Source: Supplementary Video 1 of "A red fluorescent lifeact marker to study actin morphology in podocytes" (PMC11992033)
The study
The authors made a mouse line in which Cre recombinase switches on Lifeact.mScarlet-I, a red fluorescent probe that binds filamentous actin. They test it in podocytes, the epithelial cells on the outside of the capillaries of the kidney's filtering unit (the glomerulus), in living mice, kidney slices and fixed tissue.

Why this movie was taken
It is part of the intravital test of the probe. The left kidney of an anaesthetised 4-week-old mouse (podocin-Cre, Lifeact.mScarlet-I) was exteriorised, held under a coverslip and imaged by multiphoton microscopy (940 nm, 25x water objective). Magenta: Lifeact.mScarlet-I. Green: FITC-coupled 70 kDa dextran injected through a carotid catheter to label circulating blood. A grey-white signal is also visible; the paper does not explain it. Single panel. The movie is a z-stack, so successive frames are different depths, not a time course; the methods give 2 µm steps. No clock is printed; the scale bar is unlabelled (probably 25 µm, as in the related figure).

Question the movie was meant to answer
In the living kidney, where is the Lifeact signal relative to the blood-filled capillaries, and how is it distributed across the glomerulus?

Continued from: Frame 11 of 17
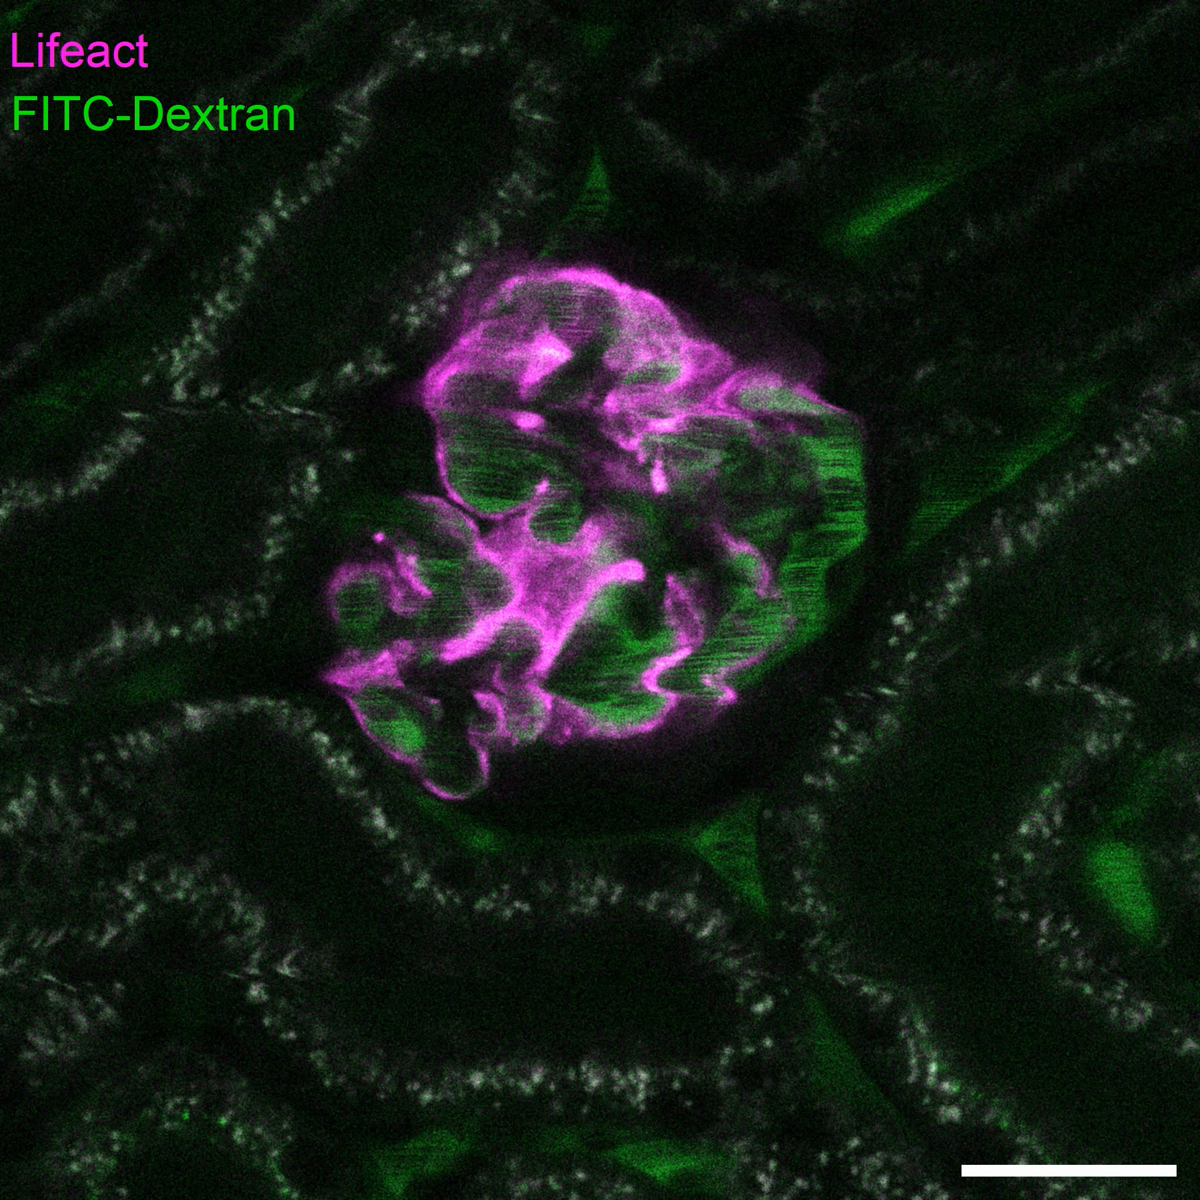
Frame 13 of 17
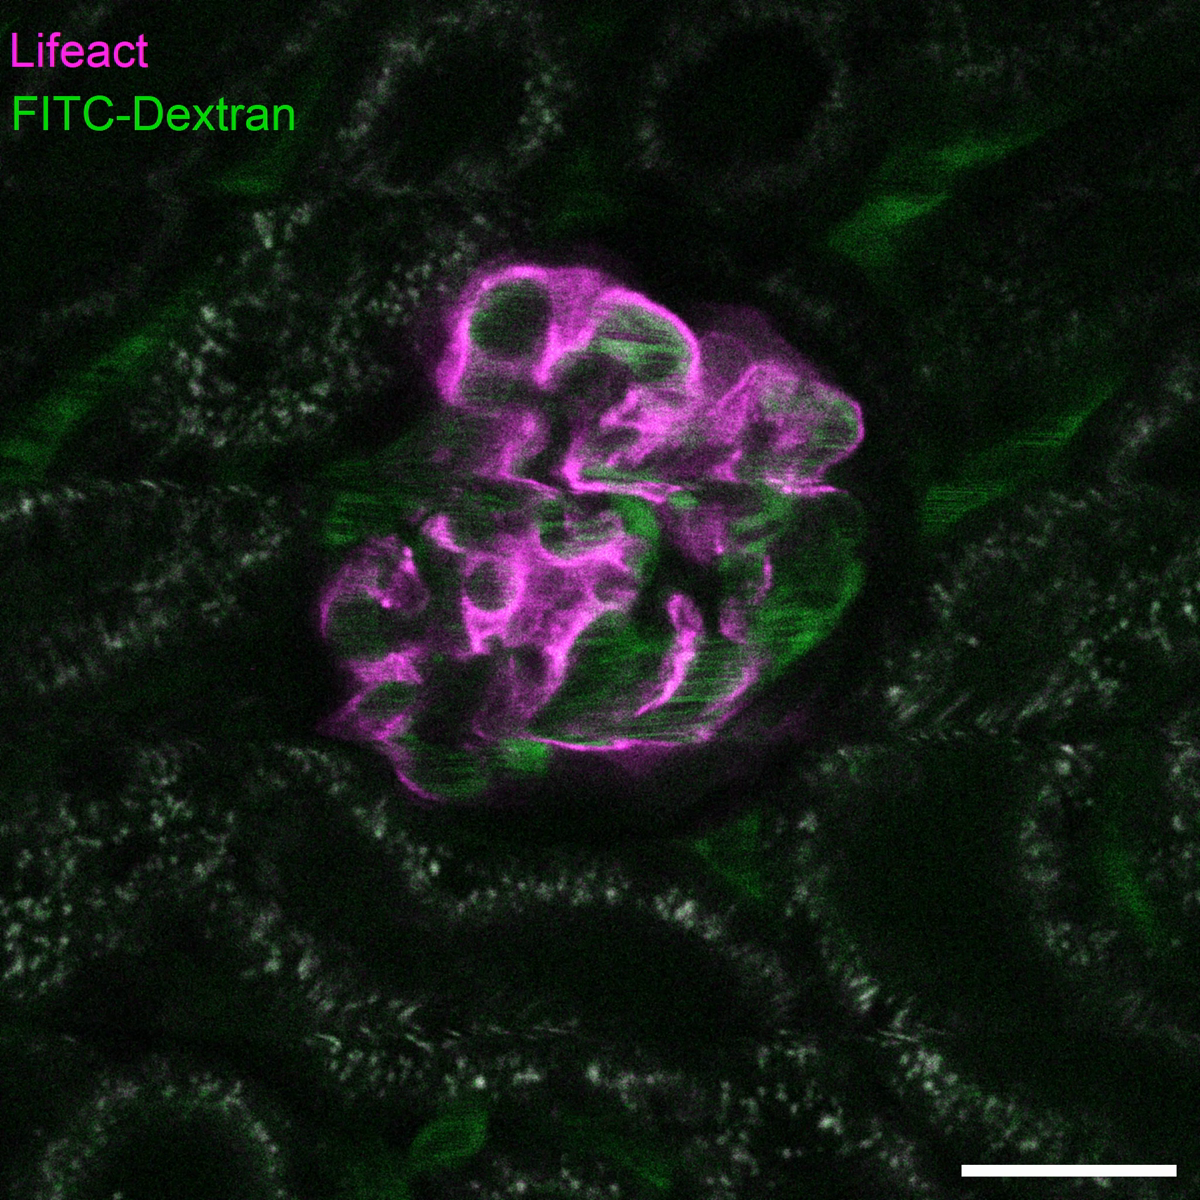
About 4 µm deeper, podocyte actin encloses small capillaries within the tuft as well as its outer surface. The star-shaped Lifeact region now surrounds rounded pockets; at least one contains faint dextran, so it is probably a capillary cut crosswise. Podocyte bodies and processes therefore probably fill the cleft between these vessels, though a smaller, darker pocket could be a podocyte nucleus.

Below it, a narrow Lifeact band about 16 µm long separates two wide, dextran-filled lumens, probably where the podocyte coats of neighbouring capillaries meet in a fold.

At the upper edge, the hazy region has opened into two distinct lumens with strong Lifeact rims and a Lifeact-filled bridge between them, supporting the grazed-wall reading. The upper part of the sparsely covered flank now shows a Lifeact-rimmed loop, but the channel below still has little outer Lifeact. On the opposite flank, a second dextran-filled area also lacks a Lifeact rim, although it lies on a motion seam crossing the middle, where shape and continuity are unreliable. An arteriolar opening remains possible for one flank, but unproven.

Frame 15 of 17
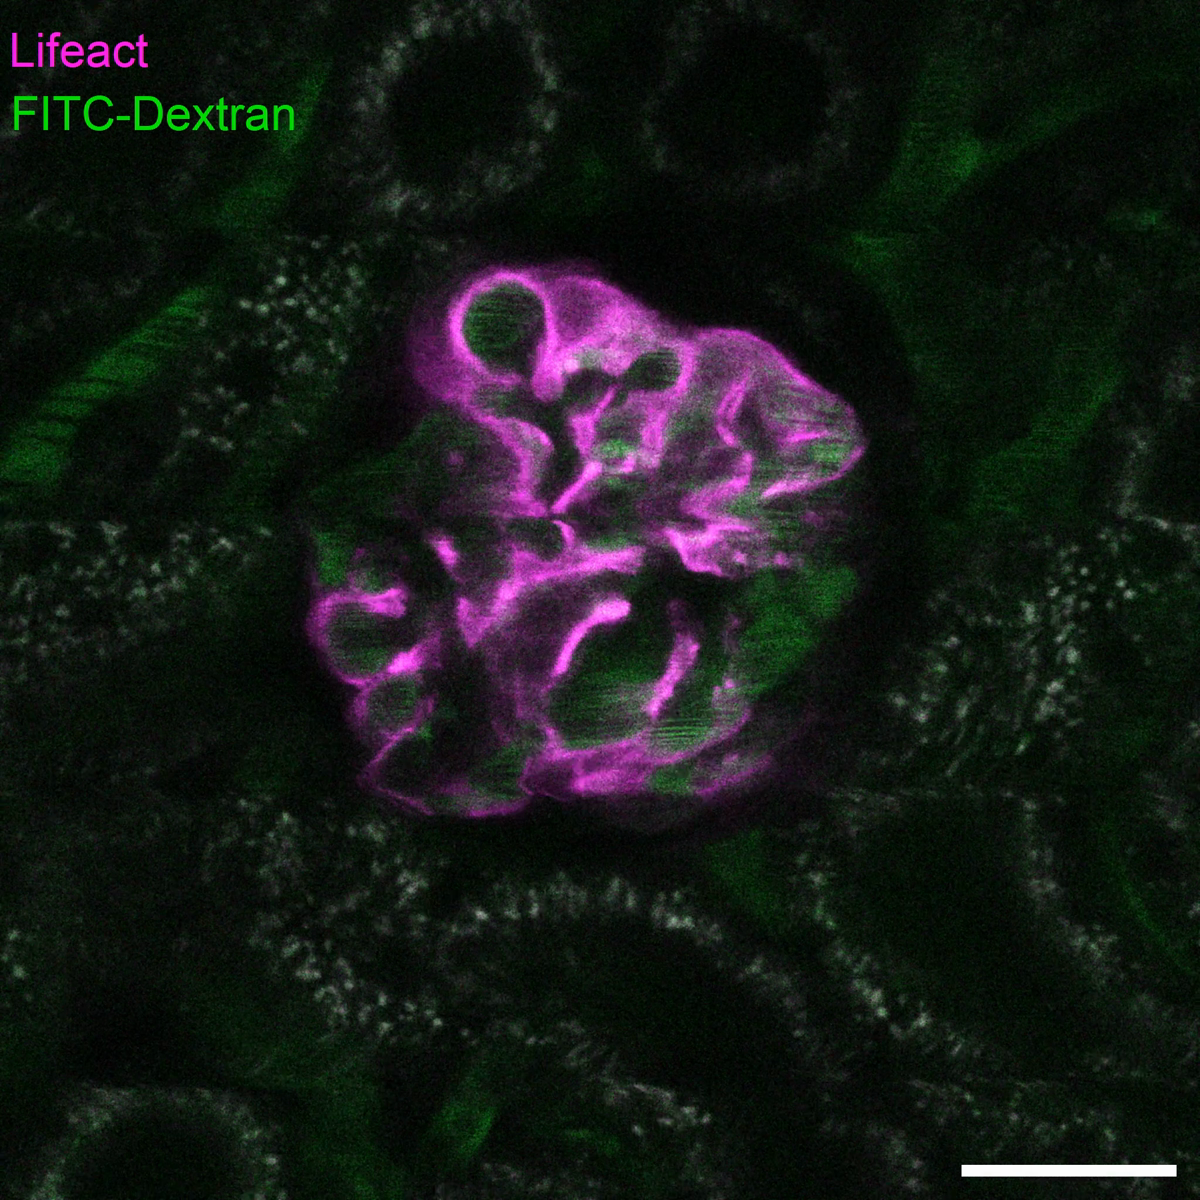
At about 4 µm deeper, podocyte actin clearly shows how capillaries anchor to the core. The large lower lumen now has a thick Lifeact band on each flank, but its inner end meets the dark, probably mesangial, region without one, and the bands stop bluntly there. As in the smaller loops higher in the tuft, this strongly supports podocytes covering the filtering wall but not the mesangial attachment. By contrast, an upper capillary has an almost complete Lifeact ring, probably because it is cut away from its attachment, with a dimmer, dextran-free podocyte body likely beside it.

The star-shaped region has lost its small rounded pockets. A dim, dextran-poor area edged by brighter lines remains, consistent with podocyte cytoplasm between actin-rich surfaces.

Both sparsely covered flanks persist: the channel on one side and the fainter, hazy, dextran-filled area on the other still have little Lifeact, so a passing motion seam cannot explain them. Because both arterioles enter on the same vascular-pole side in reconstructed mouse glomeruli (PMC7683536), arteriolar openings probably cannot explain both flanks, making uneven reporter expression more plausible.

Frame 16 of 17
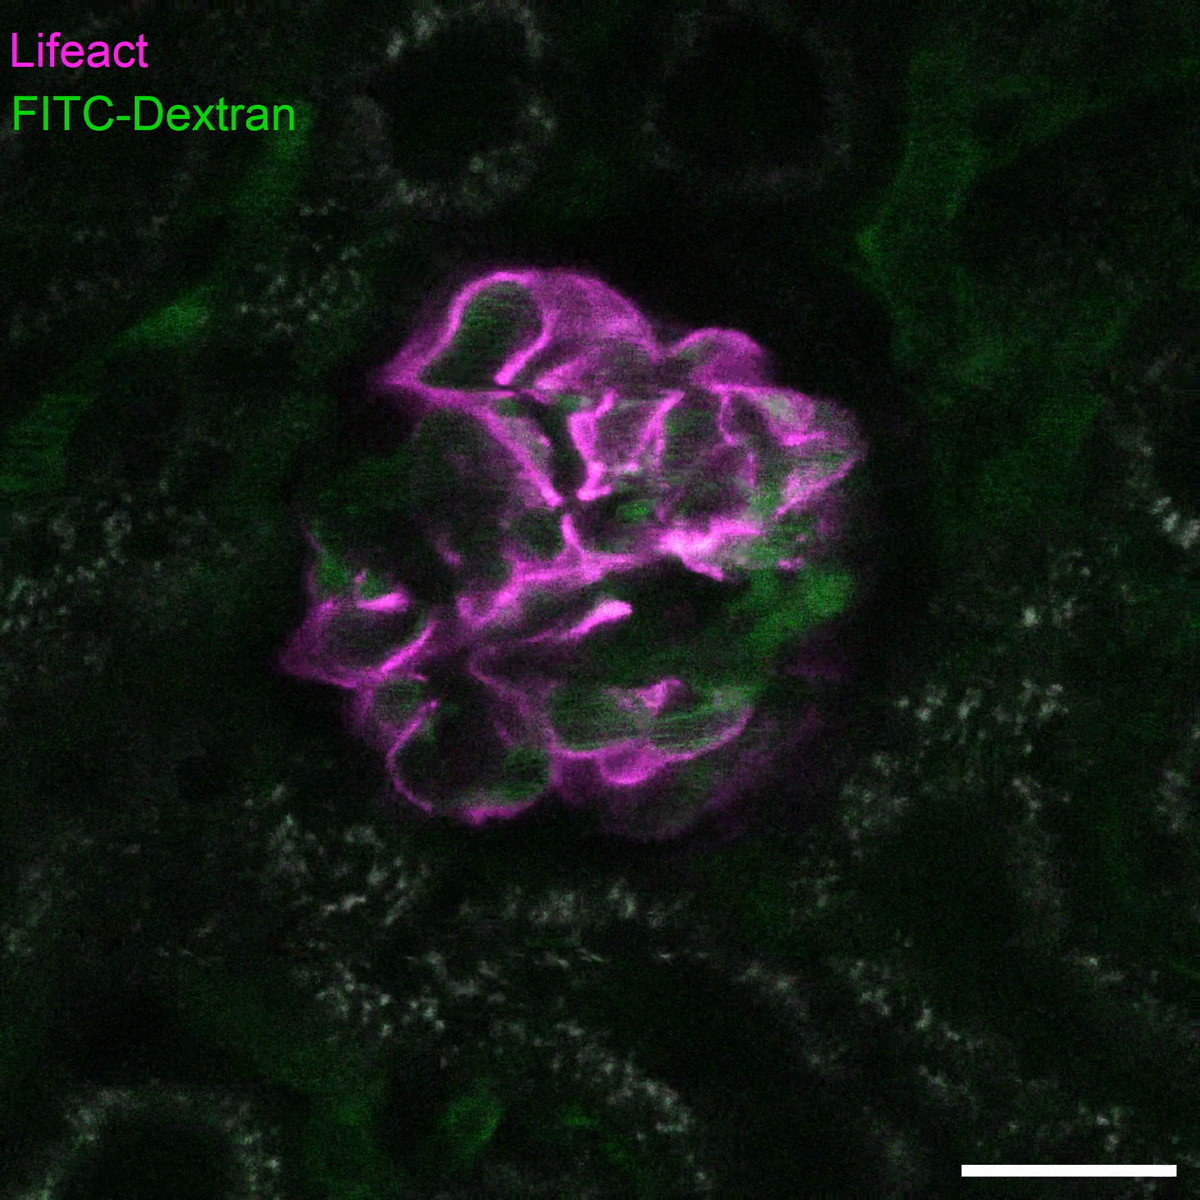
Two micrometres deeper, neighbouring capillaries join and the podocyte fold between them runs out. The thick Lifeact band that separated the two large lower lumens was about 12 µm long and is now a small, irregular island about 7 µm across, with dextran continuing around it. That fits the bottom of a cleft, where podocyte coats met between two branches of one capillary. On the outer wall below, a small dextran-free dome with a brighter outline is probably a podocyte body with cortical actin.

The upper capillary, nearly ringed before, now looks drawn out to one side, and its inner flank of Lifeact ends bluntly. Its lumen has not widened, staying about 8–9 µm across, and it leans along a motion seam at its base. Breathing has probably sheared the same vessel, so its shape does not test whether this wall attaches to the mesangium.

The star-shaped region has narrowed and lost much of its dim Lifeact interior, as if the section is leaving that podocyte body. Both sparsely labelled flanks persist, although dextran in one is now faint, so a lasting local lack of reporter or podocyte coverage remains plausible.

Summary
The glomerulus filters plasma through capillary walls that podocytes cover from outside, supported by an actin cytoskeleton. The 16 complete sections of this z-stack span about 30 µm; the scan of frame 17 breaks off before reaching the tuft. Differences between frames reflect anatomy, apart from breathing motion and blood flow. At the top (frame 1, 0 µm), the section grazes the tuft. By frame 5 (8 µm), Lifeact lines the urinary side of several dextran-filled loops, and by frame 7 (12 µm) it forms a scalloped coat that dips into clefts, with dextran-free podocyte bodies probably sitting on it. From frames 9 to 13 (16–24 µm), broader Lifeact regions fill spaces between capillaries, probably where podocyte bodies and major processes share clefts. In frames 9 and 15, Lifeact bands end bluntly where capillaries meet the dark core, probably mesangium. By frame 16 (30 µm), one fold shrinks to an island between joining lumens. Dark streaks in the dextran fit red cells passing during the scan, so the tuft is probably perfused. Bowman's space stays largely dark, consistent with retention of most dextran.

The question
Podocyte Lifeact lies outside the blood space, along the urinary side of dextran-filled capillaries. Frames 5, 7 and 9 show this best, and frame 13 shows it around capillaries inside the tuft. The signal extends across the tuft but unevenly: it is concentrated along capillary walls and in clefts, dimmer in probable cell bodies, and mostly weak or absent toward the core. Surrounding vessels and tubules lack comparable signal. The movie answers location clearly and distribution partly. If the scale bar is 25 µm, the tuft is still about 65 µm wide in the last complete section, so its far part is probably not sampled. Motion seams interrupt continuity and distort some loops, and weaker dextran in deep frames makes "dextran-free" spaces less certain. Foot processes are unresolved, and no second marker confirms podocyte identity.

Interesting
First, one flank keeps dextran-filled channels with little Lifeact from frame 9 to frame 16, and a fainter area on the opposite flank does so from about frame 13. This could mean patchy recombination, podocyte loss or, less likely for both flanks, arteriolar wall. The first gap is fairly certain, the second less so, and the cause of neither is known. Podocin or WT1 staining, with smooth-muscle actin, in the same glomerulus would separate these.

Second, the star-shaped region (frames 9–15) has a dim interior and bright edges, and a dim, dextran-poor dome seen in frame 7 can be followed into it. This suggests that podocytes serving different capillaries share a cleft, with actin concentrated at their surfaces. I am moderately sure, although grazed walls could mimic parts of it. Sparse multicolour labelling with a nuclear marker would show how many cells contribute.

Third, red-cell streaks differ in spacing and slant between vessels, which could reflect different flow speeds or directions. Confidence is low, because vessel orientation, tissue motion and scan direction also shape streaks. Repeated line scans along single capillaries would measure flow and test whether it relates to local podocyte actin.

